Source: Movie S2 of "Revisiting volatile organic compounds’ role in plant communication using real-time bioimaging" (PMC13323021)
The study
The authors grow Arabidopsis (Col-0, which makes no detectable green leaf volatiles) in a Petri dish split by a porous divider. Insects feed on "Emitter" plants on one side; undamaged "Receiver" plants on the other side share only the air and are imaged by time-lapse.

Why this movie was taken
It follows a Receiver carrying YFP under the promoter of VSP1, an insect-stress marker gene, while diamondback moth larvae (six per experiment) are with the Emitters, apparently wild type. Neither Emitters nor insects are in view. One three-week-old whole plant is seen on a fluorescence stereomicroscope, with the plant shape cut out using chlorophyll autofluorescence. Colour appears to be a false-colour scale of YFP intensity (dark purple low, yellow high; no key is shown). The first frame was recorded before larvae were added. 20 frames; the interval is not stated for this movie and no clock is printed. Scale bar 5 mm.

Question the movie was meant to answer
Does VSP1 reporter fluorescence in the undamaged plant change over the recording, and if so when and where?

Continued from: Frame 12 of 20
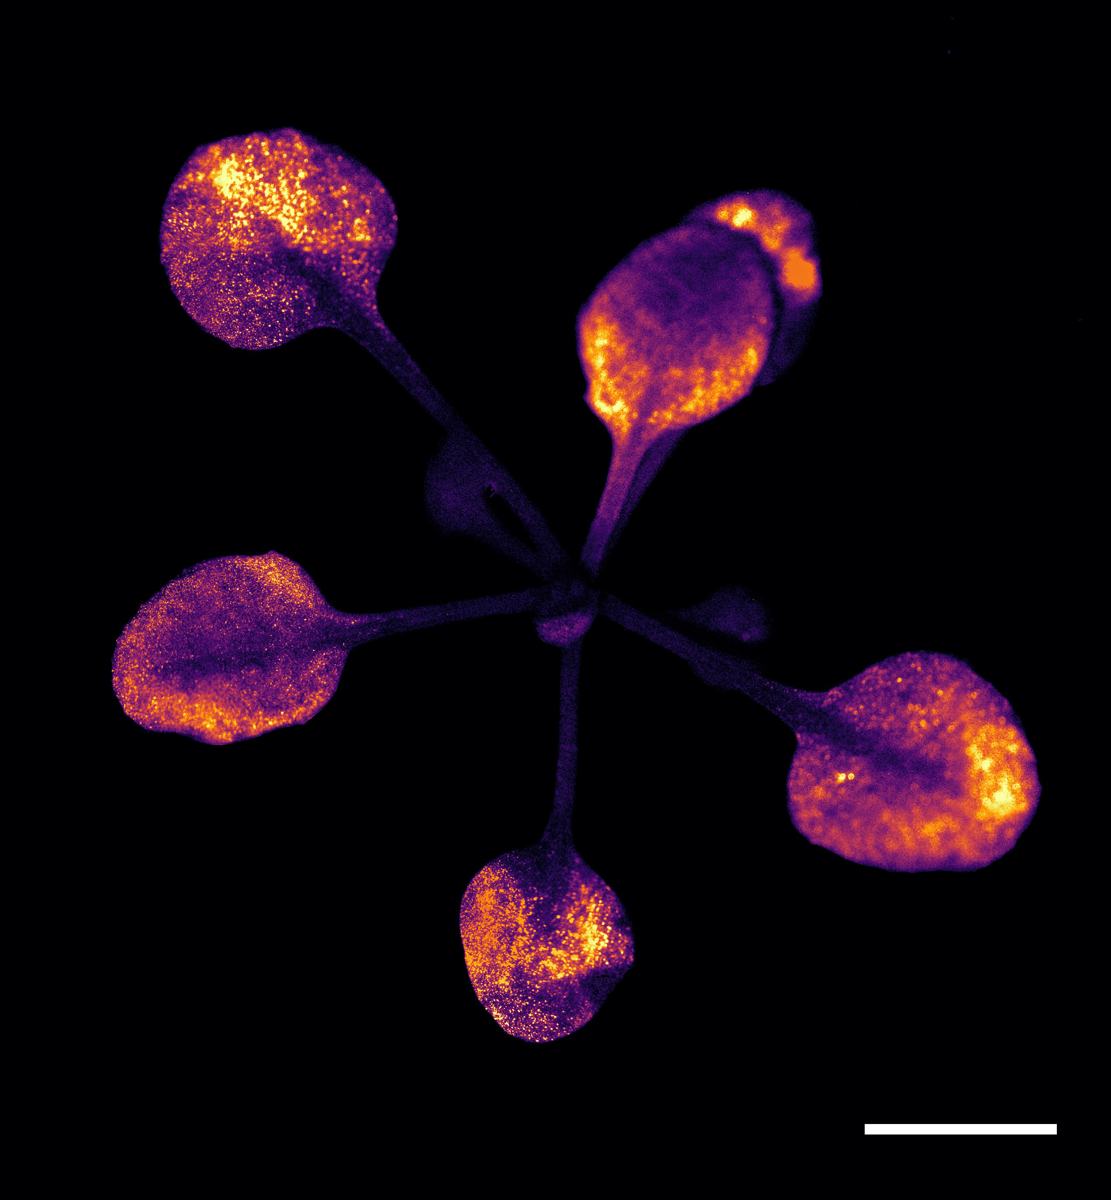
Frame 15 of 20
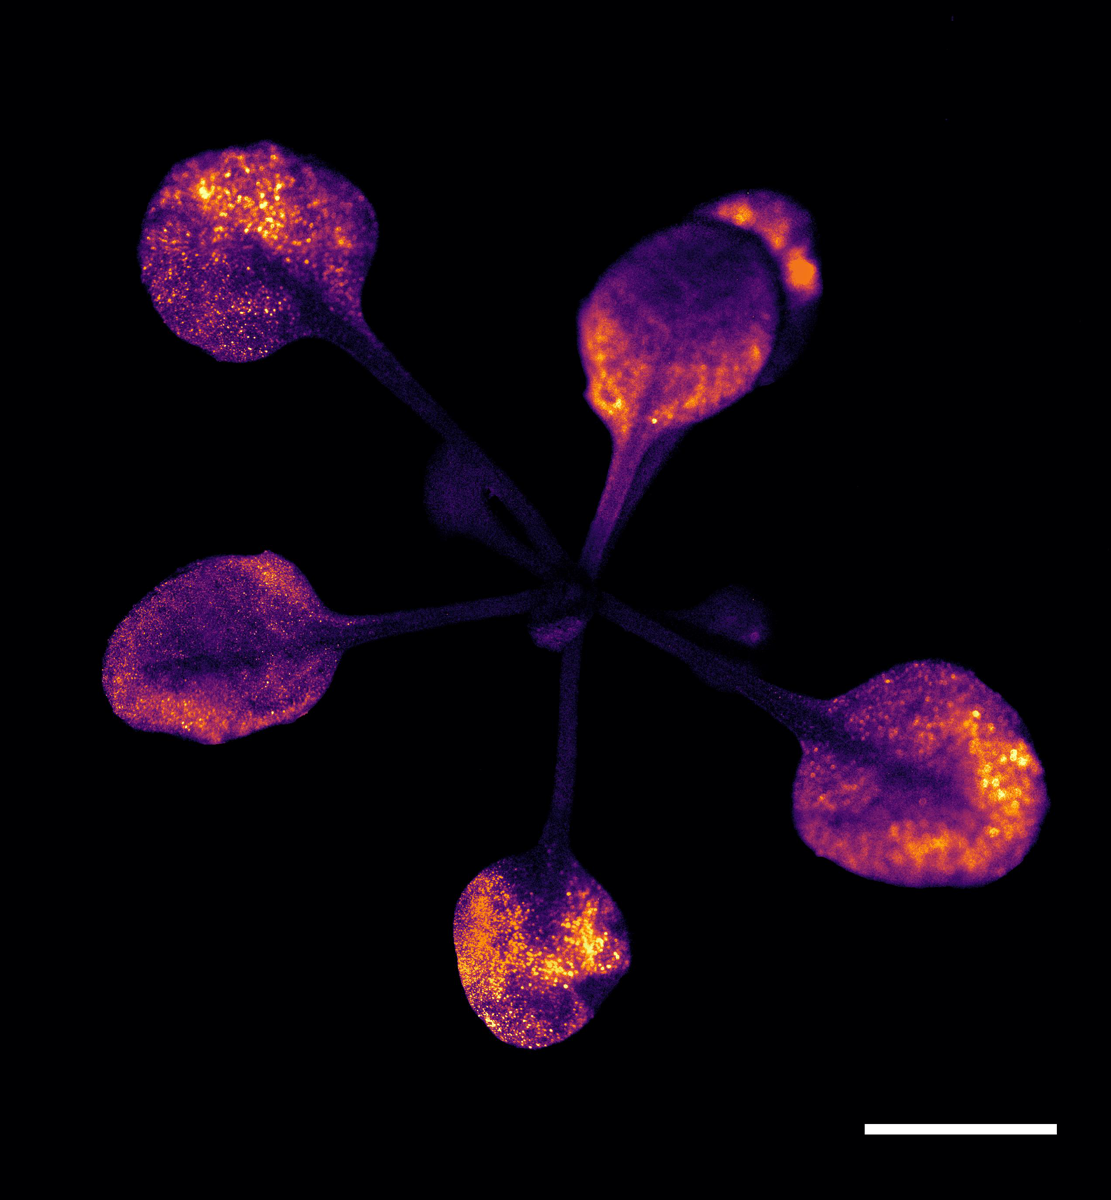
The Receiver's VSP1 response is now declining across most responding leaves, suggesting that YFP loss exceeds new synthesis. The large speckled blade dims frame by frame, the oval leaf fades along its basal flanks more than in its petiole, and the broad leaf between the speckled blades drops further. The partly hidden leaf, which had seemed to hold, now weakens at its exposed tip, and the probable emerging leaf by the apex fades too. Among the blades only the smaller speckled leaf, a late responder, largely keeps its signal, so decline seems roughly to follow the order of induction. That fits self-limiting jasmonate signalling, though a weaker airborne cue or photobleaching could contribute.

In the broad leaf opposite, the strong outer patch breaks up into discrete bright points as the signal between them falls. Some cells or small cell groups may retain or still make YFP while neighbours lose it, but continuing blade movement could also sharpen focus there. The adjacent points near its base fade one after the other, suggesting local, asynchronous shutdown or defocus. Midveins remain low. The tip spot on one probable cotyledon grows stronger against the general decline, so at least one small group of cells is still switching VSP1 on.

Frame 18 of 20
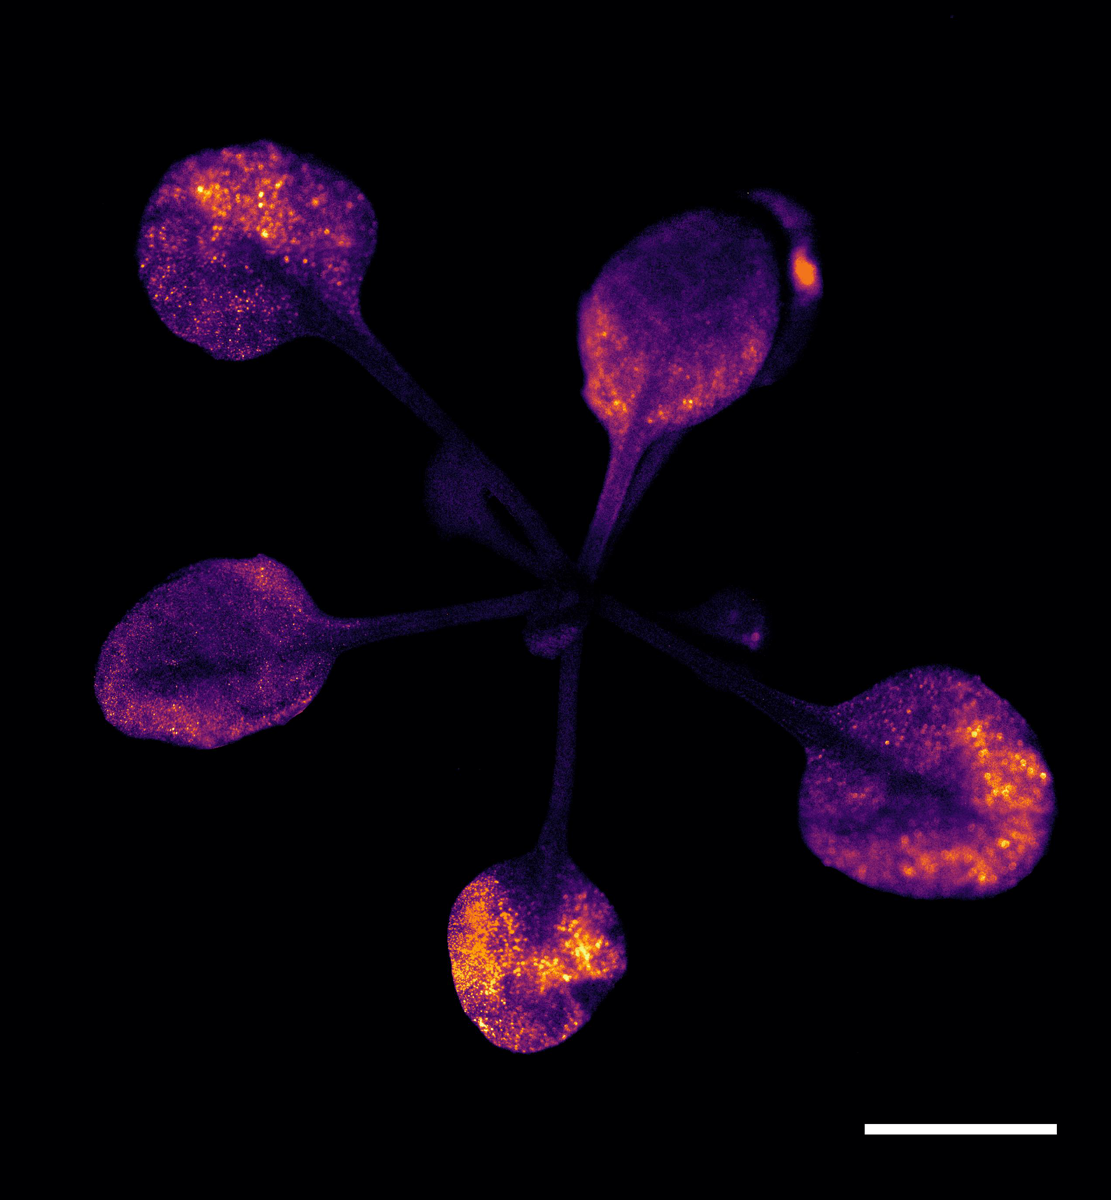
The Receiver's VSP1 response keeps receding leaf by leaf, with YFP loss still apparently exceeding new synthesis. The large speckled and oval blades fade further, and the broad leaf between the speckled blades keeps only a weak marginal band. In the opposite broad leaf, signal falls through the basal lamina and lower margin, leaving a dimmer distal patch with a few strong points. Some of these persist, but others fade and new ones appear between frames, so cells or small groups may still switch individually, although changing focus could also reveal and hide them.

The partly hidden leaf's exposed tip dims sharply, leaving one bright spot at its margin that is still clipped in the recording; the oval blade is extending over this leaf, so shading probably exaggerates the loss.

The smaller speckled leaf still holds its signal. One half even strengthens slightly while the other slips, which supports later timing in a late responder. The tip spot on one probable cotyledon also keeps brightening. These opposite trends argue against photobleaching or lamp drift alone. Fluorescence remains well above the pre-larval baseline, so the response is fading but not reset.

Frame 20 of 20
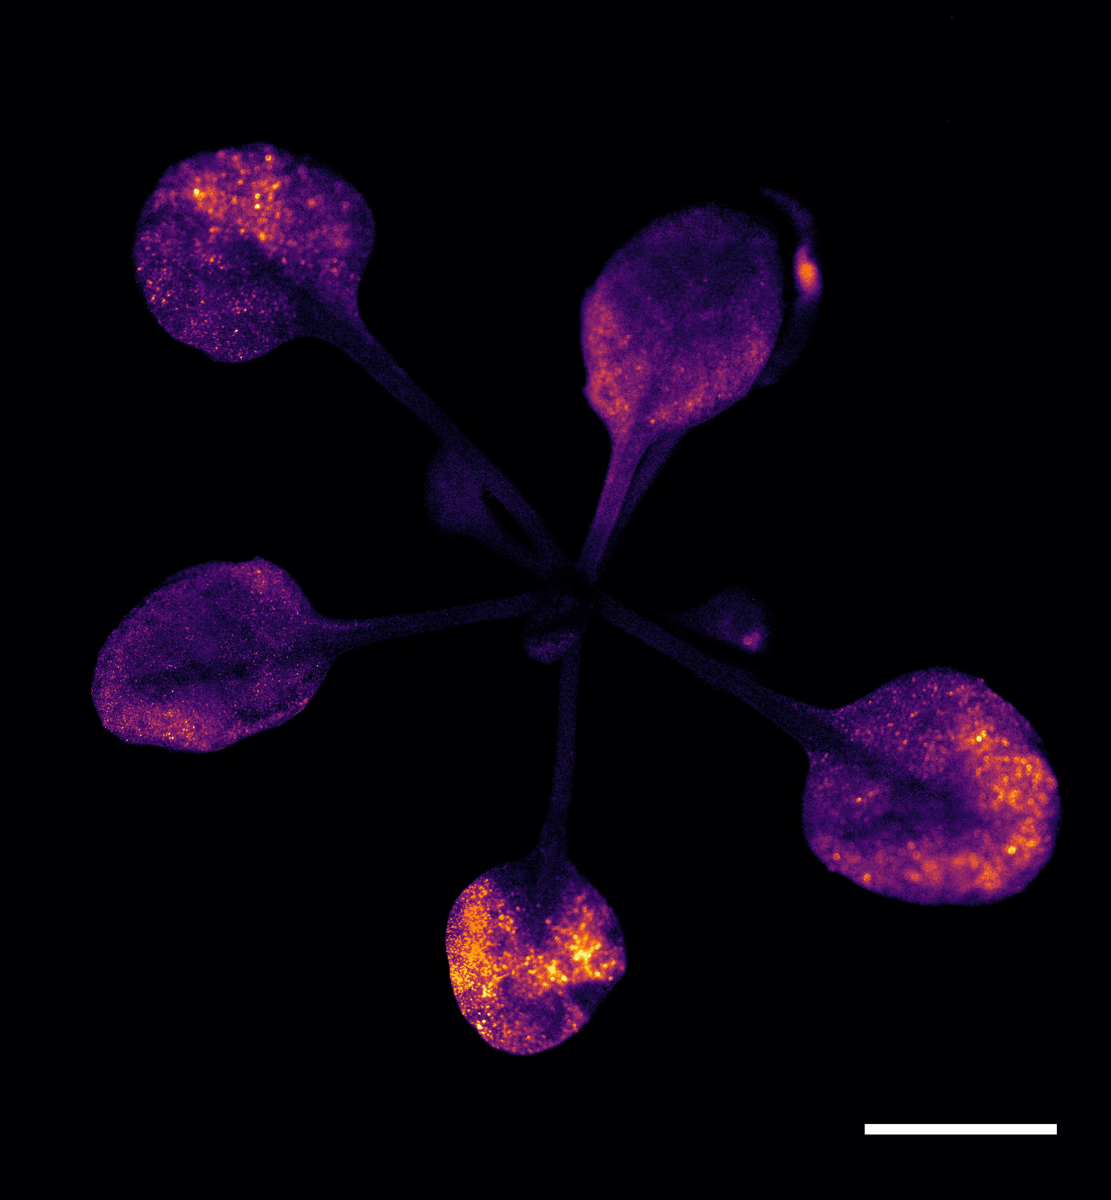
The Receiver ends the recording with its VSP1 response still winding down in most blades, so YFP loss probably continues to exceed synthesis. The oval leaf fades along its basal flanks, the large speckled blade loses more of its active field, and the partly hidden leaf's last spot shrinks and dims. The opposite broad leaf weakens more gently, with several strong points still standing out from their neighbours. The smaller speckled leaf reaches its highest mean signal at frame 19 and softens at frame 20. Because it recovered from similar one-frame dips earlier, this does not show that the late responder has begun to decline.

The tip spot on one probable cotyledon is now far brighter than when it first appeared, though it dips in the last frame. Its cells switched VSP1 on late, while most of the rosette was receding, so a common fading cue or lamp cannot explain every leaf; local stress at that tip is possible.

Overall, VSP1 output rose first in the oval leaf, spread unevenly through the blades, peaked around frames 7–9 and receded without returning to baseline. This transient fits self-limiting jasmonate signalling, but only a larva-free control can link it to airborne cues.

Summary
VSP1 belongs to the jasmonate-responsive defence programme. In other work, JA-Ile triggers JAZ repressor destruction, freeing MYC factors to activate such genes (PMC3563046), and VSP1 transcripts behave as a late marker of this signal (PMC4473988). Here YFP reports VSP1 promoter output with a further delay, because it must be made, matured and lost.

Before larvae were added (frame 1), the Receiver was near baseline except for scattered active cells in one blade. The oval leaf rose first (frame 2), and several blades were clearly responding by frame 4, as was a small organ beside the apex, probably an emerging leaf. Expression spread and strengthened unevenly to a broad maximum around frames 7–9, with late leaves catching up as early ones levelled off. Most responding blades then declined from frame 10 to frame 20, at first partly in a step shared by all blades that may be optical. The smaller speckled leaf held its signal to the end. A spot at one probable cotyledon's tip appeared around frames 10–12 and brightened until frame 19. On the display scale the rosette ended at a little over half its maximum, well above baseline.

Falling YFP means that loss outpaced synthesis, probably as promoter activity eased; two blades lost about half or more of their signal with almost no change in visible area, so dilution by growth is minor there. Self-limiting jasmonate signalling or a weakening cue could explain this. Without a stated interval, these stages cannot be given in hours.

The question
Yes: VSP1 reporter fluorescence changes in this undamaged plant. It rises from frame 2, is widespread by frame 4, is highest around frames 7–9 and recedes from frame 10. The response lies mainly in leaf laminae, plus the oval leaf's petiole and the probable emerging leaf; midvein regions, most petioles and the probable cotyledons stay low, apart from one late cotyledon tip. Leaves differ in timing and strength, so a uniform brightness change cannot explain it, although tilt, overlap and clipped patches limit comparison.

The movie answers when and where clearly in frame order, but only partly overall, as clock timing is missing. Two other Receivers in the same paper, exposed to moth- or armyworm-damaged Emitters, also rise and then fall, so the transient recurs, but both were exposed and neither is a control. The movie doesn't show that airborne cues caused the rise; that needs larva-free controls and replicates.

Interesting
1. The blade region active before larvae arrived (frame 1) stays within about the brightest tenth of that leaf through frame 20. It gains roughly fourfold by frame 9 while the whole blade gains nearly sevenfold, so it starts ahead rather than responding more strongly; partial saturation and a seam across this blade weaken the comparison. Its cells may have a lower threshold or a local stress. Testing: register leaves across many plants and correlate baseline with later gain, including larva-free controls.

2. Discrete bright points stand out in the broad leaf opposite as surrounding signal falls (frames 15–20). Some stay at the same place on the blade, but fewer than half of those in frame 15 are still found by frame 18, and others appear. Particular cells or small groups may switch on and off individually. The heterogeneity is fairly certain; the cell type is unknown, and focus contributes. Testing: confocal imaging with cell-type markers and a destabilised reporter.

3. Timing differs within one rosette: the smaller speckled leaf reaches its plateau around frame 9 and shows no clear decline, and one probable cotyledon's tip is still brightening at frame 19 while most blades fade. A sharply bounded sector near the smaller leaf's margin also stays low (frames 9–20). Leaf age, vascular supply or local stress could set timing and extent, but a fold could cause the low sector. Confidence is low for the mechanism. Testing: stage leaves, flatten them and image a jasmonate sensor alongside a constitutive reporter.

